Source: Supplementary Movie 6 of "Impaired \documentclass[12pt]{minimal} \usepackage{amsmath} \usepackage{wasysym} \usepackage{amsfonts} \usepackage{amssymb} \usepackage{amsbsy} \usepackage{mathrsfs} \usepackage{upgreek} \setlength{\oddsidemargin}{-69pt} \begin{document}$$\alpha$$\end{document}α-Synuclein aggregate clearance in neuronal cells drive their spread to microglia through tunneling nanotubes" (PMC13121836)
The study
The authors expose human neuronal cells (SH-SY5Y) and human microglial cells (HMC3) to fluorescent alpha-synuclein fibril aggregates and compare how lysosomes and autophagy respond in the two cell types.

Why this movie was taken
It belongs to a set of six on lysosome motility, covering untreated cells, and lysosomes with or without aggregate in treated cells. This one is live HMC3 cells after 16 h with 500 nM aggregates; the tracked lysosome is one the authors class as not associated with aggregate. (The caption also says "neuronal", apparently carried over from another movie.) Left panel: Lysotracker Green, which labels acidic lysosomes, in inverted gray (dark = signal). Right panel: the Alexa 568 aggregates, red, same field. The red circles and lines marked "1" in both panels are the tracking overlay, not fluorescence. Spinning disk confocal, 100x objective. The printed clock runs 00:00:00 to 00:01:19 over 80 frames; the methods give 1.537 s per frame and tracking over 2 min, so the clock may not be real time. No scale bar is visible.

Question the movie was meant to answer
How does a lysosome without aggregate move in an aggregate-treated microglial cell?

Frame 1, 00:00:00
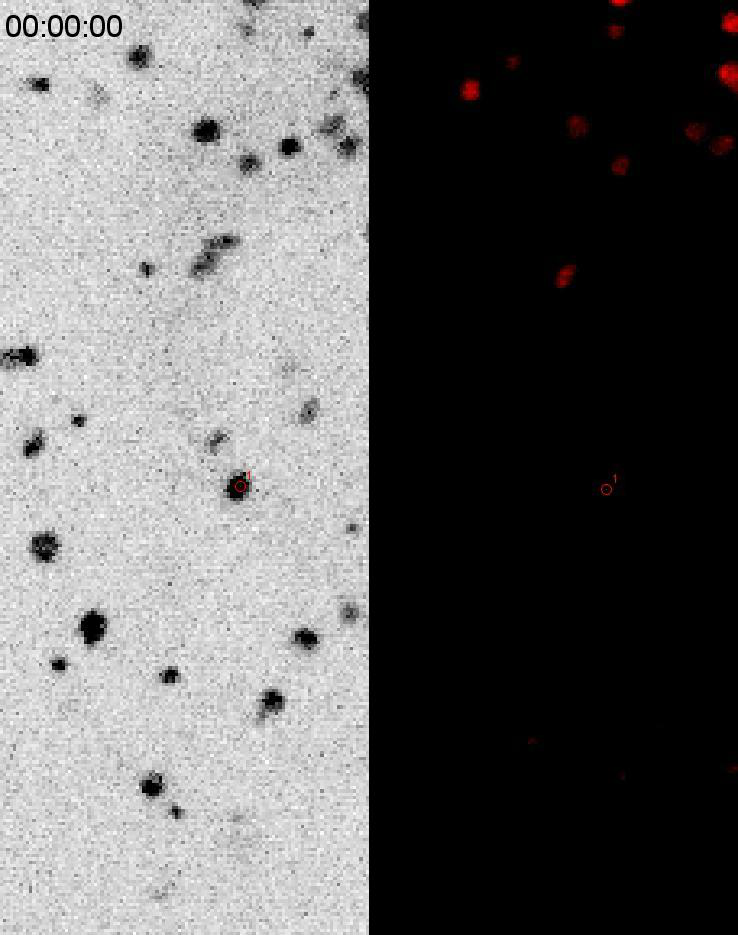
Lysosomes in this HMC3 microglial cell are the acidic end station for material taken up by endocytosis or delivered by autophagy. The V-ATPase pumps protons into them, and Lysotracker accumulates in that acid, so dark puncta report acidic compartments, probably including some late endosomes. In other cells, dynein carries lysosomes along microtubules toward the cell centre, kinesins carry them outward (PMC9452499), and tethering or crowding holds them in place between runs. The experiment asks whether a lysosome without detectable α-synuclein still moves normally when the cell has been handling fibrils for 16 h.

The cell has already sorted its fibrils unevenly. Aggregate signal coincides with many Lysotracker puncta in the upper part of the field, consistent with uptake and delivery to lysosomes, while most lysosomes around and below the tracked one carry little or none. The brightest isolated aggregate there overlaps only a faint acidic punctum, which could mean weaker acidification, but one frame cannot separate that from focus or movement between exposures. The tracked lysosome is compact and strongly labelled, so it is acidic. It shows no aggregate signal where the tracking mark leaves it uncovered, although fibrils under the mark or below the display threshold remain possible. Its motion cannot be judged yet, and with no cell edge or nucleus visible, inward and outward cannot be assigned.

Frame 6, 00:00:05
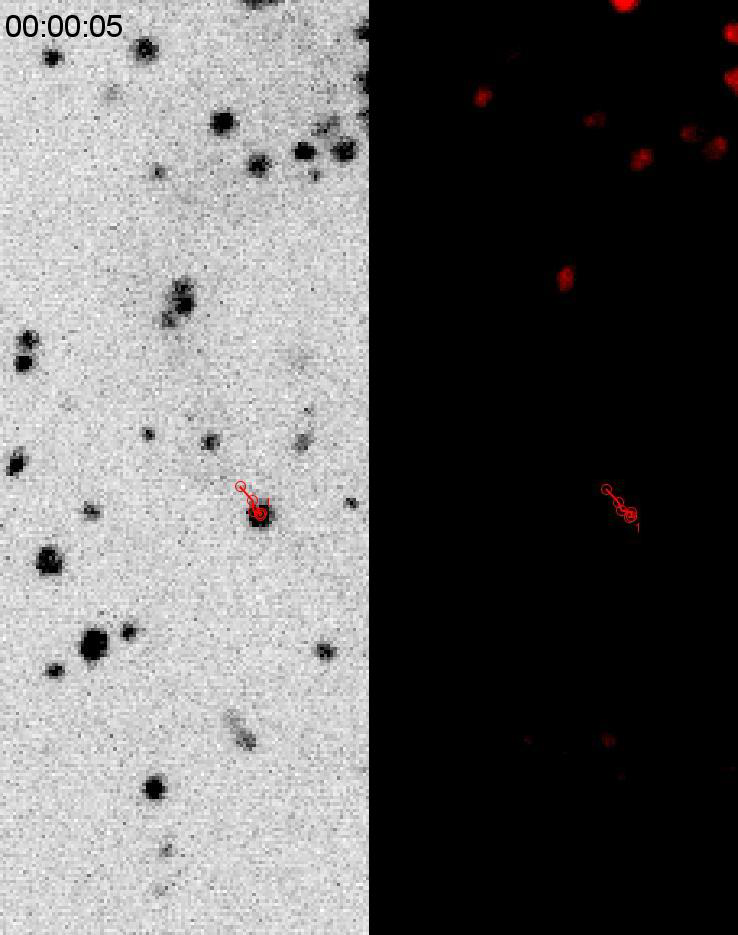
The tracked lysosome makes a short directed move and then stalls. It goes a little over its own diameter along one diagonal, with the longest step first and almost no displacement by the end. That fits a brief motor-driven run along a microtubule followed by detachment, tethering or opposing motors, though two neighbours creep partly the same way, so regional flow may contribute. It stays compact, strongly acidic and free of detectable aggregate.

Mobility varies within this one cell. The large lysosome nearby barely moves, while another strongly labelled one to its side probably runs out of the field. Carrying aggregate does not stop transport: the aggregate-bearing lysosome above advances, reverses and travels back with its cargo, as expected when kinesin and dynein compete. Its acid signal leads the aggregate signal both ways, probably because the channels were exposed sequentially.

The weakly acidic punctum with the bright aggregate stays paired with it as both shift, making chance overlap less likely and poor acidification more plausible, though unproven.

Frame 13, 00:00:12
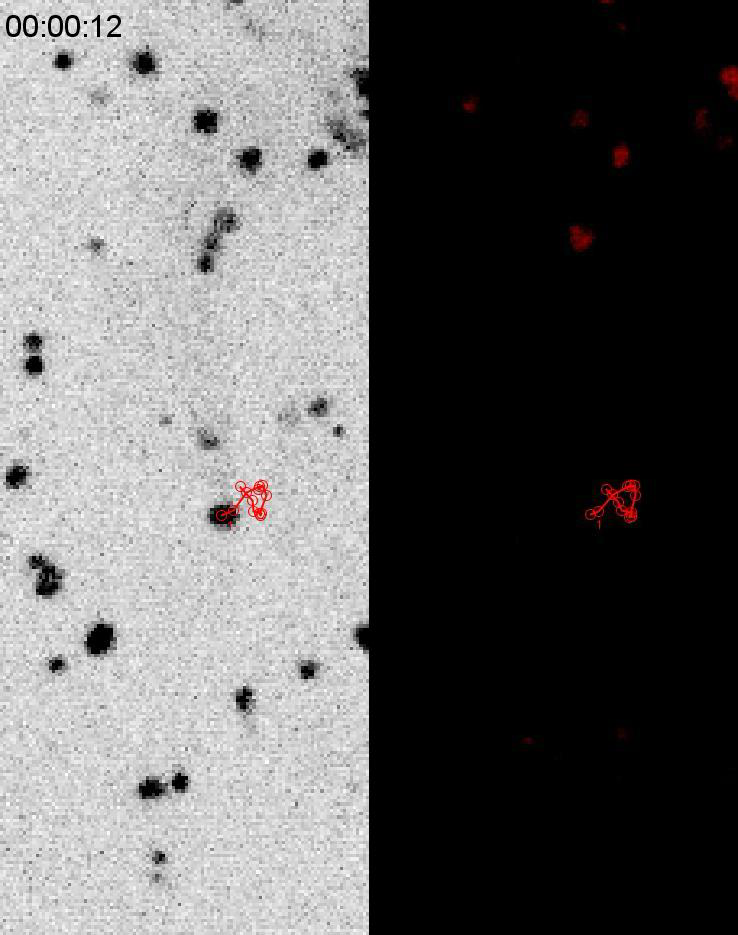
The tracked lysosome's stall was a pause, and it now switches direction repeatedly. It turns back at an angle to its first run, pauses near its starting level, then moves off in a third direction, past where it began. It ends about 1.5 diameters from where it stalled, after a path roughly twice that. Nearby lysosomes do not share these turns, which weakens the regional-flow explanation. Competing kinesin and dynein, or microtubule switching, would fit. It remains compact, acidic and without detectable aggregate.

Longer runs are also possible in this cell: the small lysosome beside the large one apparently leaves and covers several diameters in about two frames, stopping beside another lysosome. A different small lysosome reaches a larger neighbour and touches it. This could permit content exchange, but fusion is not shown.

The aggregate-bearing lysosome reverses again and makes a fast run, its acid signal drawn into a chain. That could be clustered vesicles, tubulation or motion blur, but cargo clearly does not prevent transport.

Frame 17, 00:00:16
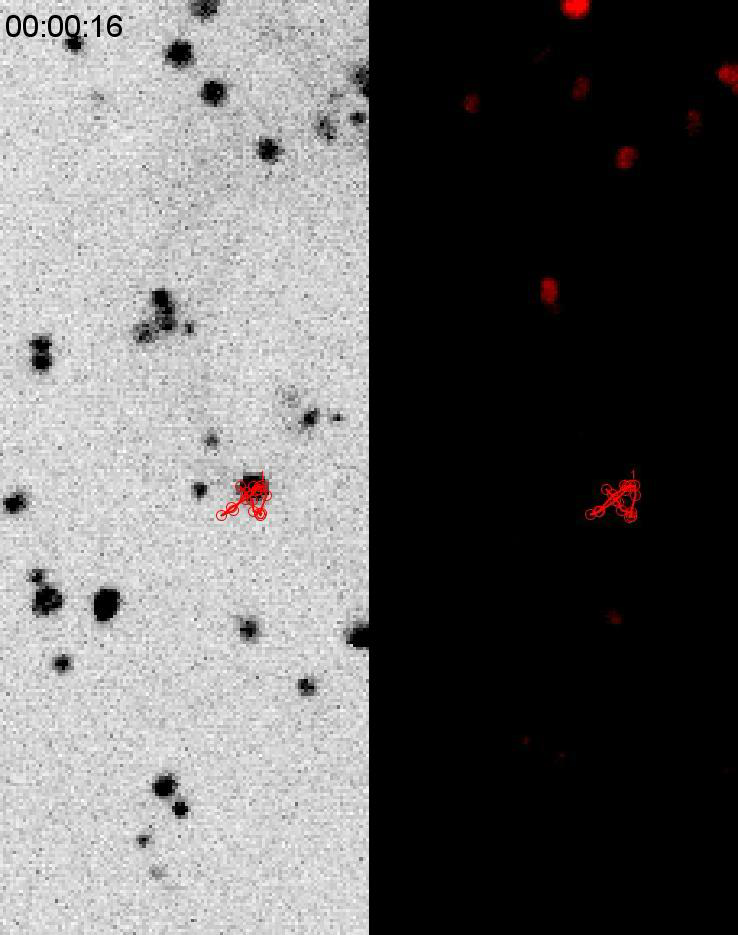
The tracked lysosome reverses and travels back along nearly the same diagonal, ending close to where it paused briefly in the previous interval and about one diameter short of its first stall. It covers most of the distance over three short steps and then slows. Retracing the line favours reversal on one microtubule, probably as kinesin or dynein gains the upper hand, over free diffusion. The large lysosome and a neighbouring cluster meanwhile creep in opposite directions, so regional flow cannot explain these movements. A small acidic vesicle appears beside the tracked lysosome and then lies apart from it, consistent with brief contact without fusion. The tracked lysosome shows no detectable aggregate.

Aggregate-bearing lysosomes also remain mobile. One with faint cargo shuttles back and forth below the tracked lysosome, while the upper chain almost pauses before moving again and rearranging into several puncta. Its persistence while slow makes motion blur unlikely and clustered vesicles more plausible. A very bright aggregate enters at the field's edge over a dark acidic body, but both are cut off there, so whether that body is its host, and how acidic a heavily loaded lysosome is, cannot yet be judged.

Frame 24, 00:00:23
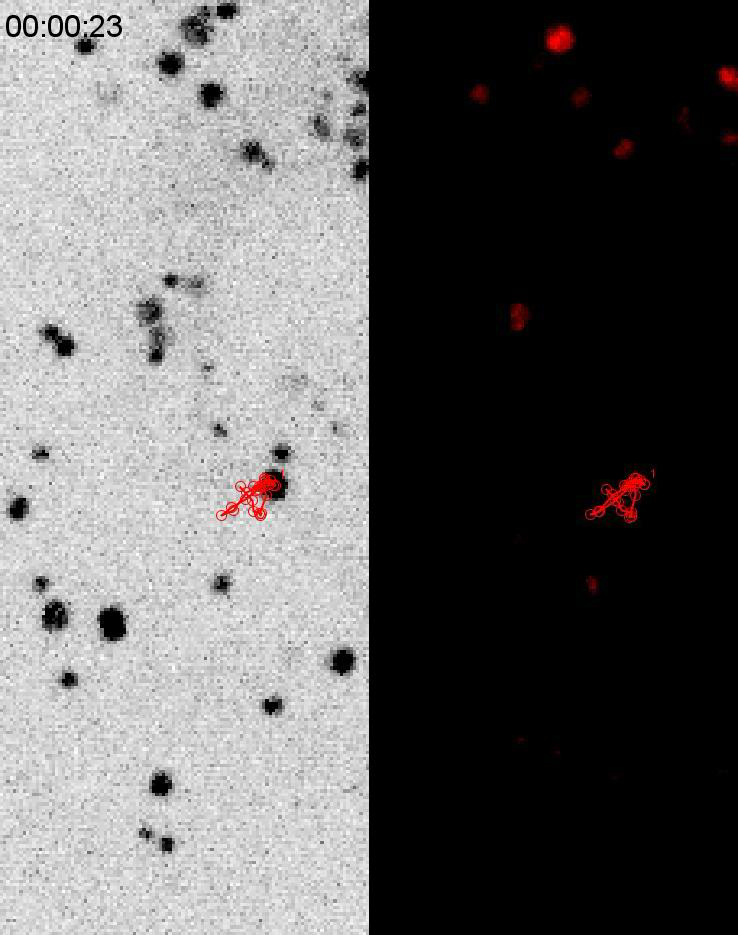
The tracked lysosome shifts from back-and-forth runs to a short advance and a dwell. It moves less than its own diameter onward along its earlier diagonal, mostly in the first two or three frames, then only jitters. A smaller lysosome approaches at the same time and stays close beside it. The two remain separate, so this suggests tethering or a shared microtubule stop, not fusion. The tracked lysosome still has no detectable aggregate and a strong acid signal, so its pause need not reflect cargo or lost acidity.

Elsewhere the faint-cargo lysosome below keeps reversing and ends nearer the tracked one, so transport remains active in this cell. The upper chain loosens into separate puncta, with aggregate mainly on a paler, patchy member, which strengthens the clustered-vesicle reading.

The bright aggregate at the field's edge comes fully into view on a patchy body with only moderate Lysotracker signal, while a compact, strongly acidic lysosome beside it carries little or none. The dark body it first overlapped was therefore probably that neighbour, although paling through focus would look similar. Reduced acidity or a lumen partly filled by aggregate could explain the patchy host.

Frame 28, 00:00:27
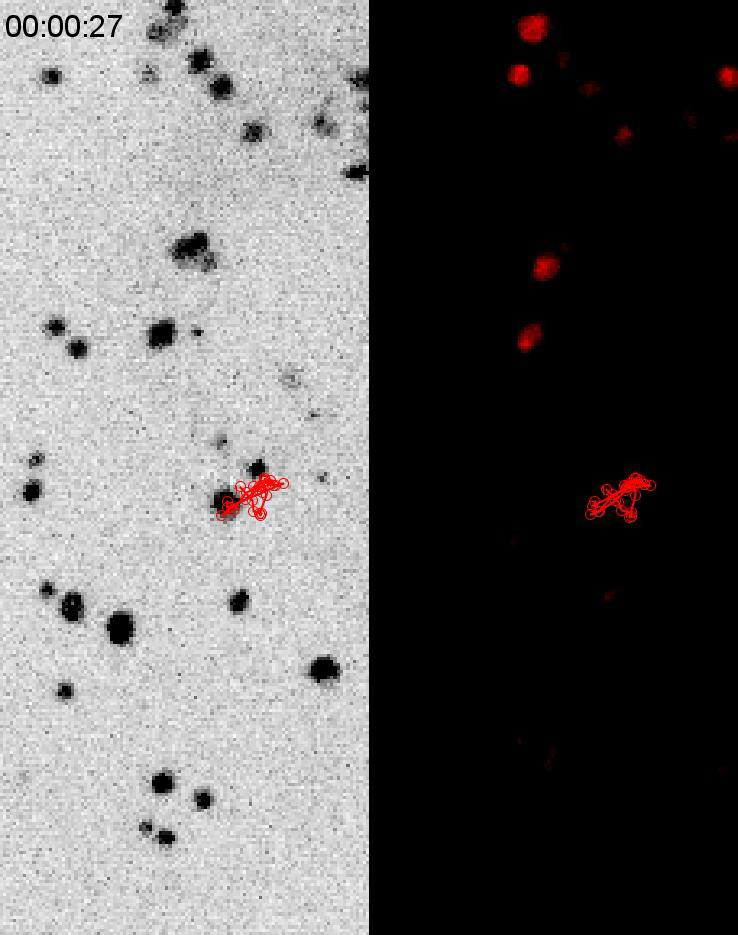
The tracked lysosome reverses again and makes one of its longest runs so far, about two of its diameters in two frames, back along its earlier diagonal to a previous turning point, where it nearly stops. This repeated retracing strengthens the case for bidirectional motors on one track. The small neighbour shifts with it on the first step, then is left behind, which fits a transient tether and argues against fusion. The tracked lysosome still shows no detectable aggregate. Another aggregate-free lysosome runs about five diameters in one general direction, so shuttling is not the only behaviour here.

The upper chain splits: one aggregate-bearing cluster moves away while a compact, aggregate-bearing lysosome stays behind. Both signals strengthen together there, so the pallor I noted earlier was probably focus. By contrast, a compartment near the heavily loaded lysosome brightens sharply in aggregate signal while its Lysotracker stays faint, making poor acidification more plausible than defocus.

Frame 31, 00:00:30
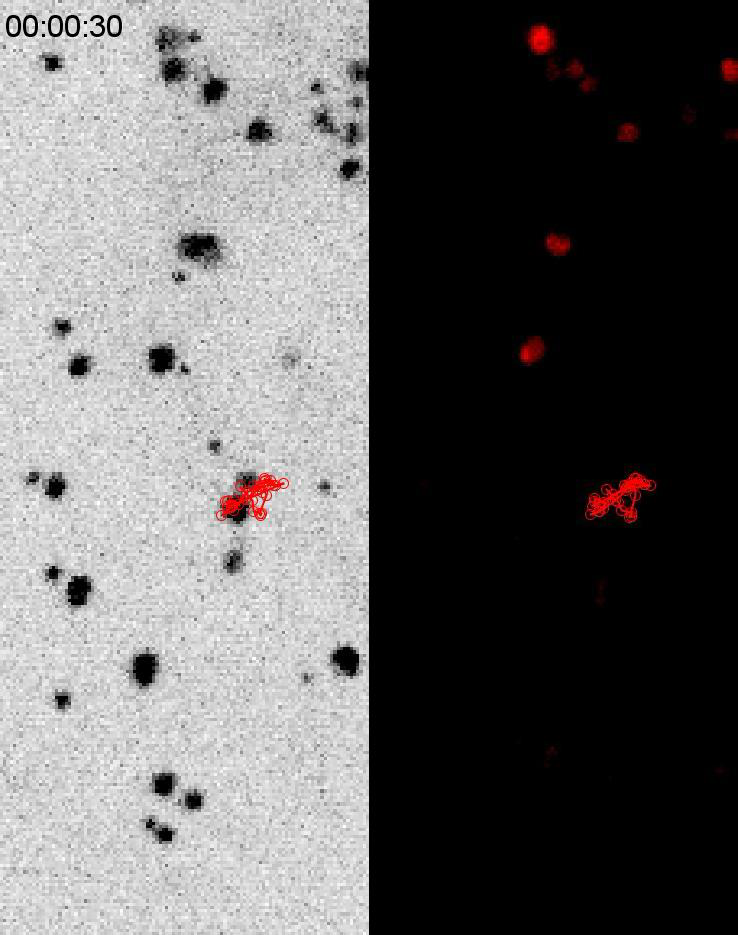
The tracked lysosome has entered another dwell: it stays at its turning point for about two frames, then drifts back less than half its diameter. Its small neighbour closes in again until the two touch or overlap, so their separation did not end the association. A tether or shared microtubule would fit, and fusion is still not shown. No aggregate is detectable in the tracked lysosome.

The pause is local. Below, a large aggregate-free lysosome steps away about 1.5 diameters, while the faint-cargo lysosome loses most of its Lysotracker signal within one frame, then partly recovers as it moves toward the tracked one. Its aggregate signal fades too, favouring movement through focus over a pH swing.

Cargo-bearing lysosomes also keep moving: the upper cluster and the compact lysosome move farther apart. The weakly acidic, bright compartment approaches its heavily loaded neighbour, then disappears as that neighbour brightens. Merging, overlap or focus could explain this, so its poor acidification remains untested.

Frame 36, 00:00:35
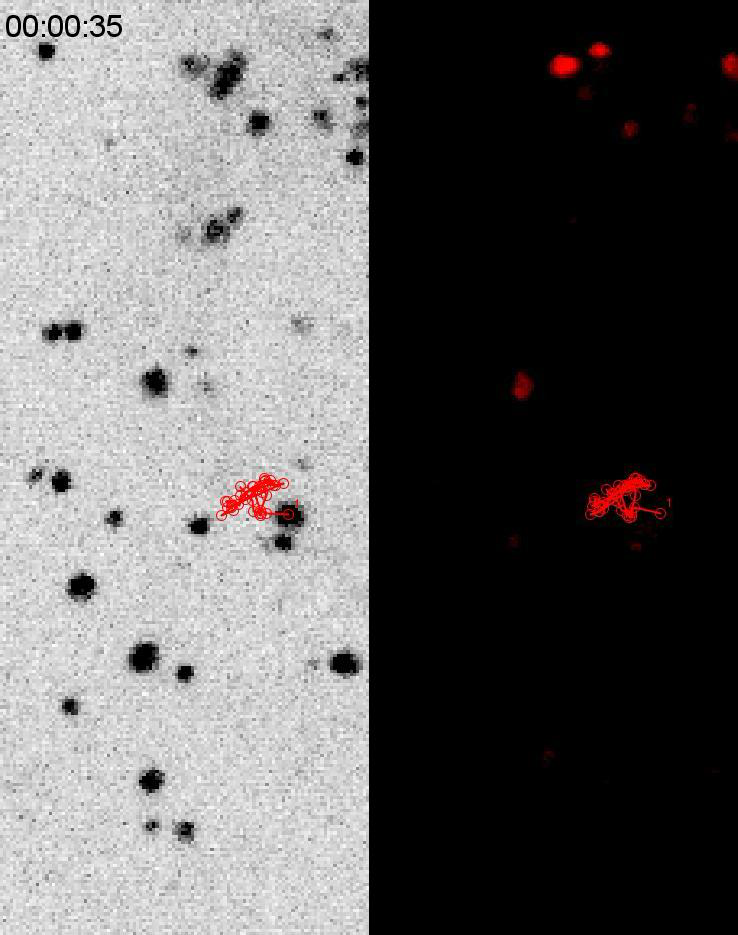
The tracked lysosome leaves its diagonal route. It first backs along the diagonal by about its own diameter over two frames, then turns off to a place it visited earlier, pauses for about a frame, and takes one fast step of roughly a diameter into new territory. Pausing before changing direction fits switching at a microtubule crossing, though the microtubules are unlabelled. Lysosomes cluster under the overlay and then separate: one stays behind while another travels beside the tracked one and emerges distinct below it. That again favours transient tethering over fusion, although crowding makes identities less certain. Faint aggregate signal lies next to this companion, but none is evident in the tracked lysosome.

The upper cluster loosens again and its aggregate signal vanishes within one frame, too fast for degradation, so cargo probably left focus. At the top, a second bright aggregate is separate from the heavily loaded lysosome, weakening the merging explanation. It now lies beside strong Lysotracker signal, so its acidity remains unresolved.

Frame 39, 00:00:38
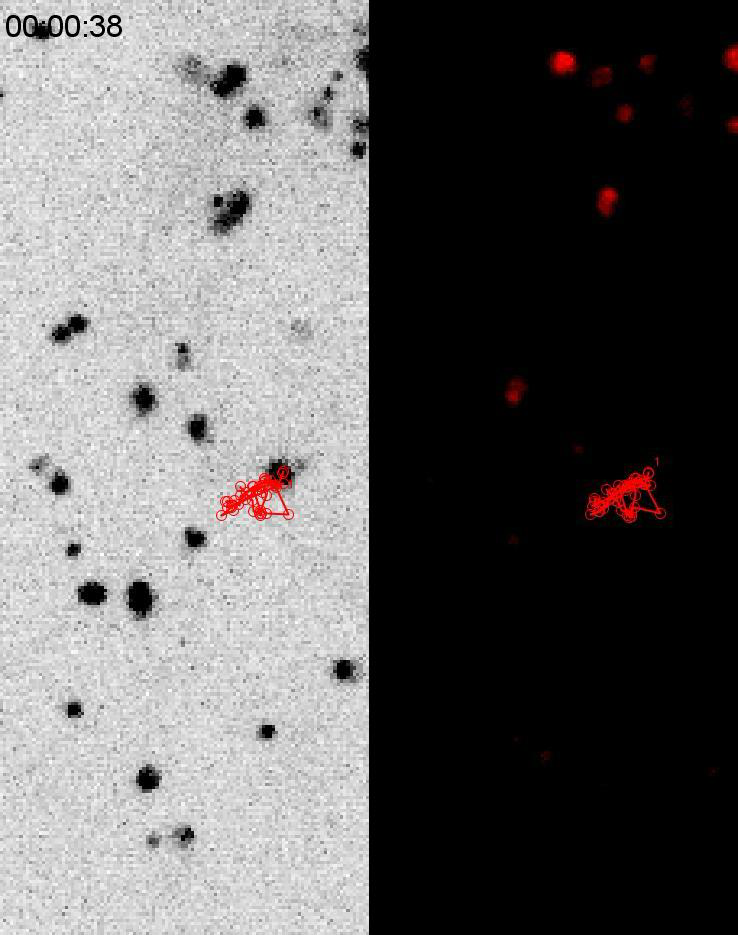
The tracked lysosome abandons its excursion and rejoins its usual route. It returns a little over one diameter in one fast step to the old turning point, moves about half a diameter beyond it, then stalls. The bent return fits a reversal and change of microtubule, though a flexible track is also possible. It stays strongly acidic without evident aggregate.

Its companion does not follow. It leaves its place below, and a similar lysosome appears several diameters away with faint aggregate trailing it. These are probably the same organelle on a long run, which fits a transient association and again suggests light cargo does not block transport.

Further down, the large aggregate-free lysosome jumps about 1.5 diameters and slows near another, while its small neighbour probably makes a longer run the opposite way, so flow cannot explain both.

In the upper cluster, Lysotracker strengthens and bright aggregate returns, strongly supporting loss of focus earlier, not degradation.

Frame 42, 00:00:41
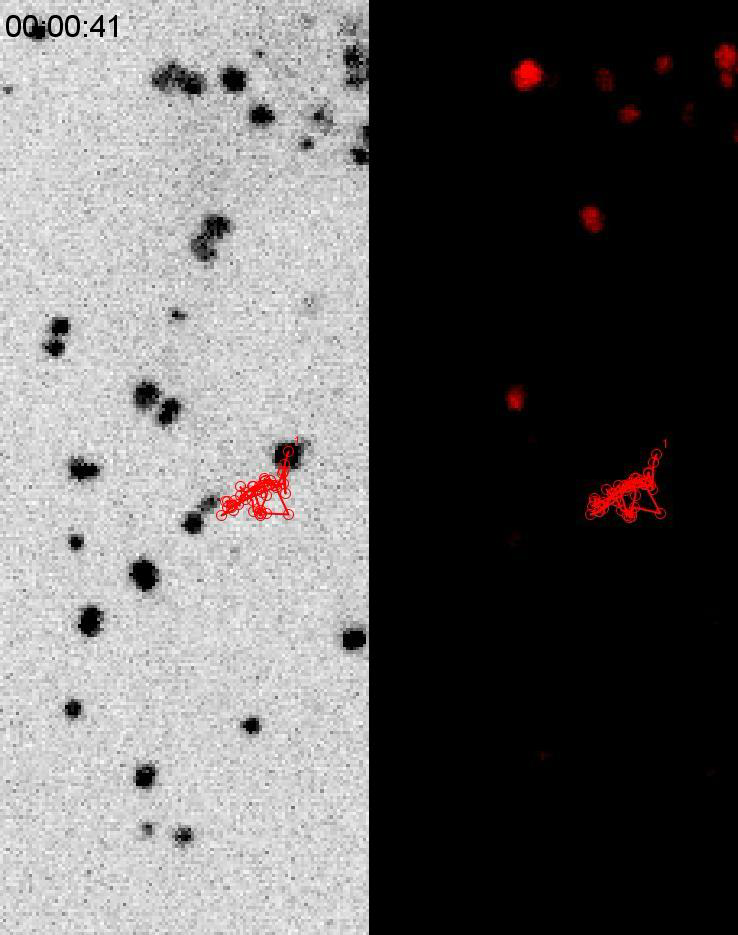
The tracked lysosome turns into ground it has not visited before. It first slips back about half its diameter, then advances roughly a diameter in one step and slows on a shorter one, off its usual diagonal. A brief reversal before the new run fits opposing motors at a microtubule crossing. It stays strongly acidic, with no evident aggregate. Below, two large lysosomes shift in opposite directions, so flow alone cannot explain this.

The former companion closes on the compact aggregate-bearing lysosome and stops beside it. Its Lysotracker signal pales and returns over two frames, so focus is likelier than a pH swing. Contact could allow exchange, but they remain separate.

The upper cluster hesitates, then steps about a diameter with its cargo. At the top, the brightest aggregate travels with a patchy compartment whose Lysotracker and aggregate signals both strengthen, suggesting its earlier pallor was partly focus. It appears at least moderately acidic, though an adjoining acidic lysosome may contribute.

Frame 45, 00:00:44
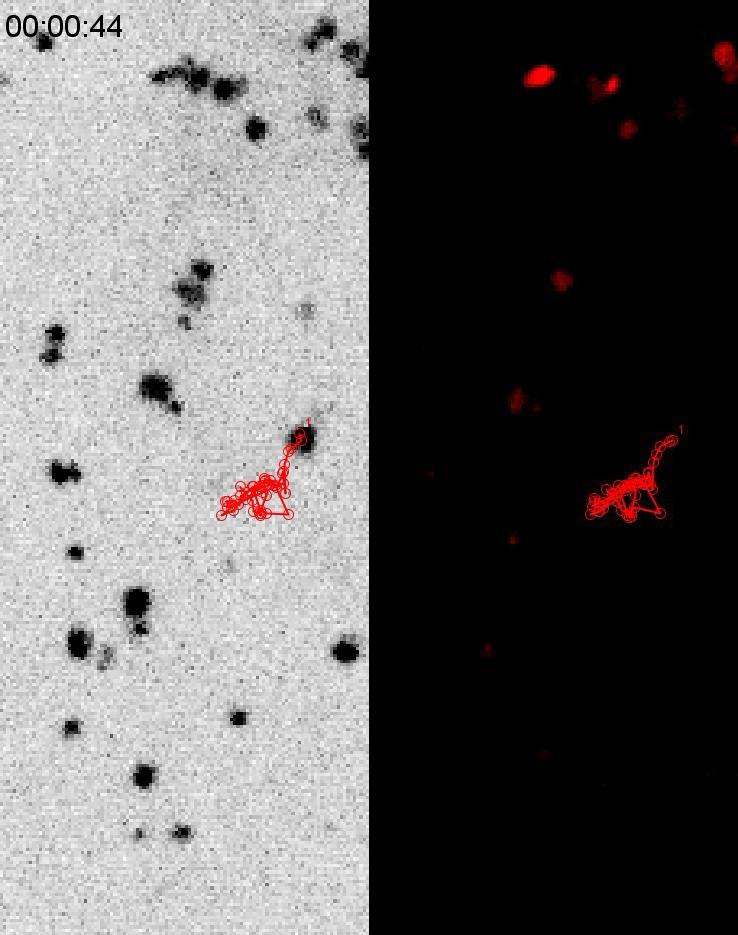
The tracked lysosome extends its excursion, then runs out of drive. It barely moves at first, advances about half its diameter in one step, and stalls, so the new run is shorter and slower than its earlier ones. Several lysosomes below drift the opposite way, so shared flow cannot account for its advance; motors on a second microtubule still fit. It remains acidic and without evident aggregate.

The longest run belongs to a cargo carrier. A faint acidic compartment, paired with a stronger lysosome near the old route, brushes past the large lysosome and reaches the next one, travelling roughly five diameters in two frames. Its faint aggregate signal makes the same trip, strengthening the case that light cargo does not block transport. A small lysosome stays against the large one, perhaps its former partner.

The former companion and the compact aggregate-bearing lysosome now overlap, leaving one larger body and a small neighbour. Fusion is possible, but stacking would look the same. The upper cluster advances about two diameters with its aggregate.

